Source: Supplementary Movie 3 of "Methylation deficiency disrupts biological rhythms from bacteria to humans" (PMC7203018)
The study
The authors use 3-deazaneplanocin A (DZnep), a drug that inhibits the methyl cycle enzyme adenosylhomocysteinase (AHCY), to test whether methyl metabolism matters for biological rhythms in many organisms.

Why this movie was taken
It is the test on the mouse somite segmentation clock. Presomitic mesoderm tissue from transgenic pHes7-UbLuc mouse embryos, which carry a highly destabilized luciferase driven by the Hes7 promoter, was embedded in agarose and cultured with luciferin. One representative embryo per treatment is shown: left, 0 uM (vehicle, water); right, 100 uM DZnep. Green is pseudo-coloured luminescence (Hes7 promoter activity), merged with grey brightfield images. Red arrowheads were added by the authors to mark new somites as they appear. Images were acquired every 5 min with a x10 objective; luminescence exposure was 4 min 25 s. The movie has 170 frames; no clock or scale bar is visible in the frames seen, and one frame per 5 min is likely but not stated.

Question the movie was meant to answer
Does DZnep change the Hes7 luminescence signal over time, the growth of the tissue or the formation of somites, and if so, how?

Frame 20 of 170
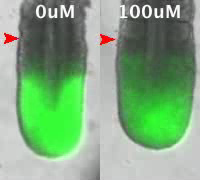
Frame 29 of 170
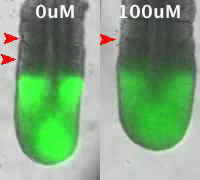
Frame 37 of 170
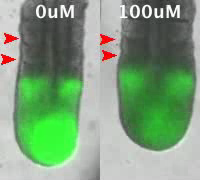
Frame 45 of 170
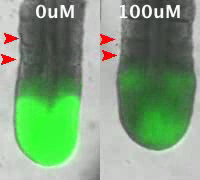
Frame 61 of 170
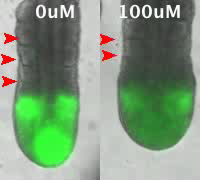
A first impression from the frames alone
Control Hes7 waves continue for hours after the last marked somite. Frames: the third and last control mark is present by frame 54, yet further full waves follow. At frames 97-121 older clefts can still be seen, but no clear cleft appears tailward of them. Knowledge: a clock cycle normally sets aside one somite pair. Inference: boundary formation (determination, Mesp2 activation or epithelialization) has probably become uncoupled from a working oscillator. If so, somite count is a poor readout of clock failure here, and the equal final count of three in both explants says little about the drug.

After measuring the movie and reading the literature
Clock waves outlast somite marks; uncoupling unproven
In the one untreated mouse tail explant filmed, the segmentation clock makes four more waves after the last marked somite, but a faint unmarked boundary appears on one side and even old boundaries then fade from view, so the movie cannot show that somite formation has separated from the clock.

What cannot be tested comes first: there is one control explant with brightfield, no boundary marker and no depth series, so whether and why boundary formation failed stays open.

Each turn of the mouse segmentation clock normally sets aside one pair of somites. The first reader saw Hes7 waves continue after the third and last control mark, and inferred that boundaries had come apart from the clock.

The waves are real in 1 of 1 control. Marks appear at frames 9, 25 and 52; Hes7 peaks fall at 23, 49, 78, 104, 130 and 155. Four full waves follow the last mark. Movie 2 repeats these peaks but appears to show the same explant (r=0.989), so it is no replicate.

The missing boundaries are less secure. Arrows are annotation, not measurement. I scored dark transverse lines in averaged brightfield. Left clefts 2 and 3 reach 5.2 and 3.5. An unmarked fourth line appears on the left near y=90, scoring 1.4-1.6, against maxima of 1.05 in midline tissue and 1.04 in the same flank over the same period. Its spacing from cleft 3 is like that between clefts 2 and 3.

Several measurements count against it. It switches on within about four frames, as compression can cause; the right flank shows no line; and an earlier wave-edge artefact reached 1.4. I hold it as a probable, not proven, boundary.

Visibility also matters. Cleft 3 became clear only 24-32 frames after its mark. With that delay and the clock's period (inference), cleft 4 should be clear near frames 102-110, and cleft 5 near 130. But by frame 140 even old clefts are barely detectable. So only one post-mark cleft is testable, and it is present on one of two sides.

True weakening is not excluded. The distance from wave front to cleft 3 grows from 27 to 50 px between frames 80 and 128, and is 29-34 px even to the fourth line. Front steps shrink too.

The paper reports delayed somite appearance with drug and plots continuing control oscillations (Supplementary Fig. 4), but nothing examined compares somites with waves. Its claim rests on delay, marks at 25 v 31 and 52 v 75, which equal counts do not undermine. The caution against using the final count is fair.

Separation of clock from visible somites is already published, nearest in chick explants. My judgement: a sound wave count joined to an over-read absence.

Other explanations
1. Real weakening or loss of boundary formation while the clock runs: about 30-35%. For: four waves but at most one one-sided cleft; distance from front to cleft 3 grows 27, 40, 45, 50 px at frames 80, 105, 116, 128, and even to the left fourth line it is 29-34 px. Against: lost positive controls after about frame 130; left line at normal spacing; one explant; no marker. Part of the growing gap simply reflects cleft 3 ageing.
2. Smaller segments as the PSM is used up: a possible contributor, about 25%. For: front steps shrink from about 16 to 8 px. Against: tissue moves headward, so fixed-frame steps are not segment lengths, and the one candidate segment is not small.
3. Fourth line is a codec artefact: about 25%; its failure would raise rival 1, not exclude it. For: sudden onset, one side, 1.4 wave-edge artefact earlier. Against: two rows inside its block, exceeds same-flank null, persists across about 25 frames.
4. Late waves are display artefacts: under 2%; Movie 2's separate rendering gives peaks at 23, 49, 77, 104, 128, 154, 179.

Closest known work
Nearest: PMC9266262 (opened by passages): chick explants; says morphological somite formation is uncoupled from molecular segmentation (citing Palmeirim 1998, not opened), and under blebbistatin only 1-2 ill-defined somites form while hairy1 stripes are counted as clock cycles. Same: clock without good clefts. Different: chick, drug, fixed tissue. Left as new: only that a live vehicle-treated pHes7-UbLuc mouse explant may do this, which the movie does not establish.
PMC8048467 (opened by passages): review; conventional gastruloids lack morphological somites and low-percentage Matrigel allows them; mouse tail explants used for live clock imaging. Different: stem-cell aggregates.
PMC2836991 (opened by passages): late chick clock stops while unsegmented PSM remains; the opposite order.
PMC6011172 (not opened; abstract): geminin loss disrupts boundaries with normal cyclic genes.
PMC6769302 (not opened; abstract): model of PSM size and somite size.

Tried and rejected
Repeated or spliced frames: no near-duplicates. Edge-outline notches as an independent cleft read-out: too shallow and disturbed by arrow pixels. Drug explant clefts: too faint in averaged brightfield for comparison. Movie 2 as a replicate: same explant. One-to-one matching of waves to clefts in tissue coordinates: not resolved, as tissue moves tailward then headward. Sparse midline null was replaced by a matched same-flank null; it did not change the result.

